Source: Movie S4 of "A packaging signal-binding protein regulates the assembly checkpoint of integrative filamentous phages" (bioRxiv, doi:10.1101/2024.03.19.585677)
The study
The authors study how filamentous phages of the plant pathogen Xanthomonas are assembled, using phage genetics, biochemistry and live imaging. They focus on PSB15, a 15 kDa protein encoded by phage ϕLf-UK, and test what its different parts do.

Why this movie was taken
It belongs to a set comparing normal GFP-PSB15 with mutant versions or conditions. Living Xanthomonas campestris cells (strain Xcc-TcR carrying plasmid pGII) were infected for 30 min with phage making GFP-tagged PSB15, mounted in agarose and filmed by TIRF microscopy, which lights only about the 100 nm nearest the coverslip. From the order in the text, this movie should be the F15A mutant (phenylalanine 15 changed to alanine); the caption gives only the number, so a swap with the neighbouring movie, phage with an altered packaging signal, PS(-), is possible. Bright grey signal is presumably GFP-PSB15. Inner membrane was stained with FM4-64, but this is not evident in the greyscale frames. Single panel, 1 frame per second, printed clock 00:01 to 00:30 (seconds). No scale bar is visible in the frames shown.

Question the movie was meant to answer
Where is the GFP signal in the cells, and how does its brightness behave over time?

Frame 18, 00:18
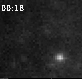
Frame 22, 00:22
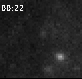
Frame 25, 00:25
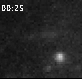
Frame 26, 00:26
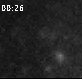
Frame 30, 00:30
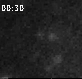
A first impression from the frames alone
The cluster collapses within one second into a broader, dim patch that stays at the same site. Seen: between 00:25 and 00:26 the compact core loses more than half its signal. What remains is wider and diffuse, slanted at 00:26 to 00:27, and then fades over about four seconds. The neighbouring weak patch keeps most of its signal at 00:26, so illumination and focus did not fail across the field. Established: bleaching dims a focus gradually and does not widen it. Inference: the cluster may have come apart, with some PSB15 spreading locally along the envelope or over a phage DNA circle, perhaps when an assembly event ended or failed. A compact cluster retreating from the coverslip would also dim and blur, so the widening needs measuring.

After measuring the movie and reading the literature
Bright phage-protein spot fades, leaving a faint smear
In one infected bacterium a glowing phage-protein spot loses about half its light within one second without brightening its surroundings, and the dim remnant looks wider one to two seconds later; the loss is already plotted by the authors, and why the remnant is wider was not determined.

PSB15 gathers at a cell pole and leaves; the paper uses the length of its stay to ask what releases it. The first reader proposed that in this F15A cell the cluster came apart within one second and spread locally. The tests that would settle this, deeper illumination and labelled DNA, cannot be run on this file, so the cause stays open.

What is seen, in one event in one cell: between 25 and 26 s the peak falls from 154 to 63 and the fitted volume by 54%, while the field and a neighbouring patch hold steady. Frame 25 is a brief rebound; against 22-24 s the fall is about a third.

Spreading should move light outward. Instead every ring out to 10 px loses light, and the centre-to-surround ratio stays at 0.40. Outer rings do lose a smaller share, and the width, 3.31 px, is borderline against 3.27 px expected from dimming. So no spread is shown in that second, though a small one is not excluded.

A wider remnant follows. At 27 s its width is 4.1 px in both fits, beyond the controls; at 28 s it is wide but the value depends on the fit window; at 29-30 s it is not secure. Its centre has moved about 1.9 px. Total light from 26 to 27 s is flat or falling depending on the background used.

I first explained the remnant as a weak patch already hidden under the focus. My own control weakens that: one-sided light of similar kind surrounds the focus in all five other movies opened, and the mirror test was mixed. I now hold only that most of the visible signal left and a remnant of unknown origin stayed, at about 45%. Retreat from the glass (28%) and dispersal of a minority of the protein (20%) remain.

Elsewhere, four losses of half or more in a second occur in three of five movies. Two can be read, S5 and S6, and neither widens; both S1 losses are confused by neighbours. In S3, none of 28 dim frames reaches 4.1 px.

The source paper shows this cell, with the faint patch at 28 s, plots a matching trace, and already names release from the pole or dissociation of the punctate structure. It measures the brightest pixel. Two E. coli papers opened on membrane foci do not report this. What is left as new is a modest late widening in one cell.

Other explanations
1. Focus moving off the glass, or cell tilt, about 28%. For: dims, blurs and shifts the centre together; rising frame 2 is also dim and fairly wide (3.4 px). Against: neighbouring patch steady; a small retreat in the evanescent field should dim with little blur (inference). Decisive test not possible here.
2. Local dispersal of a minority of the protein over the pole, about 20%. For: frame 27 is wider than the controls allow, outer rings lose proportionally less at 26, fitted volume flat 26 to 27. Against: no ring gains at 26; fixed-background total falls 26% from 26 to 27; 0 of 2 readable losses elsewhere widen. Membrane proteins in E. coli have D of 0.13 (TatA-GFP) and 0.035 square micrometres per second (mobile AcrB-GFP), which would spread 0.4-0.7 micrometres in a second (my arithmetic), so a patch lasting seconds would need slow or confined movement. Different protein and species.
3. Bleaching, about 4%: signal fluctuates and rebounds at 25; rate not measured.
4. Noise or compression alone, about 3%: unlikely for 27, possible for 29-30.
5. Spreading over a phage DNA circle: untestable without DNA label; F15A has no measurable PS DNA binding in Table S2, which makes it less likely.

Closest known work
Nearest: source preprint 10.1101/2024.03.19.585677 (opened, passages): same cell, same fall, same idea of release or dissociation of the punctum. Left as new: only the width and shift of the dim remnant at 27-28 s in 1 cell. PMC4276291 (opened, passages): GFP membrane protein foci and diffusion in E. coli by TIRF and FRAP; no phage, no cluster loss. PMC4768149 (opened, passages): AcrB-GFP foci become mobile when a complex is destabilised; lateral movement of foci, not a polar cluster dispersing. PMC9569847 (opening of search result only): T7 on bacteria by TIRF, infection not assembly. Searches on filamentous-phage assembly and Xanthomonas phage listed no live-cell study of cluster dispersal.

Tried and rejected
Field-wide failure of light or focus: rejected, field and neighbour steady. Low signal alone as cause of the width: rejected for 27, unlikely for 28, not rejected for 26, 29, 30. Constant background patch from the start: rejected, absent at frame 1. Hidden patch under the focus as a shown fact: withdrawn, because similar one-sided light surrounds foci in all 5 other movies and the mirror test was mixed. Two-component fit: core width hit its limit in many frames. Frame 28 width: value changes with fit window, 4.14 or 5.71. Absolute scale not used: bar is only in the figure.

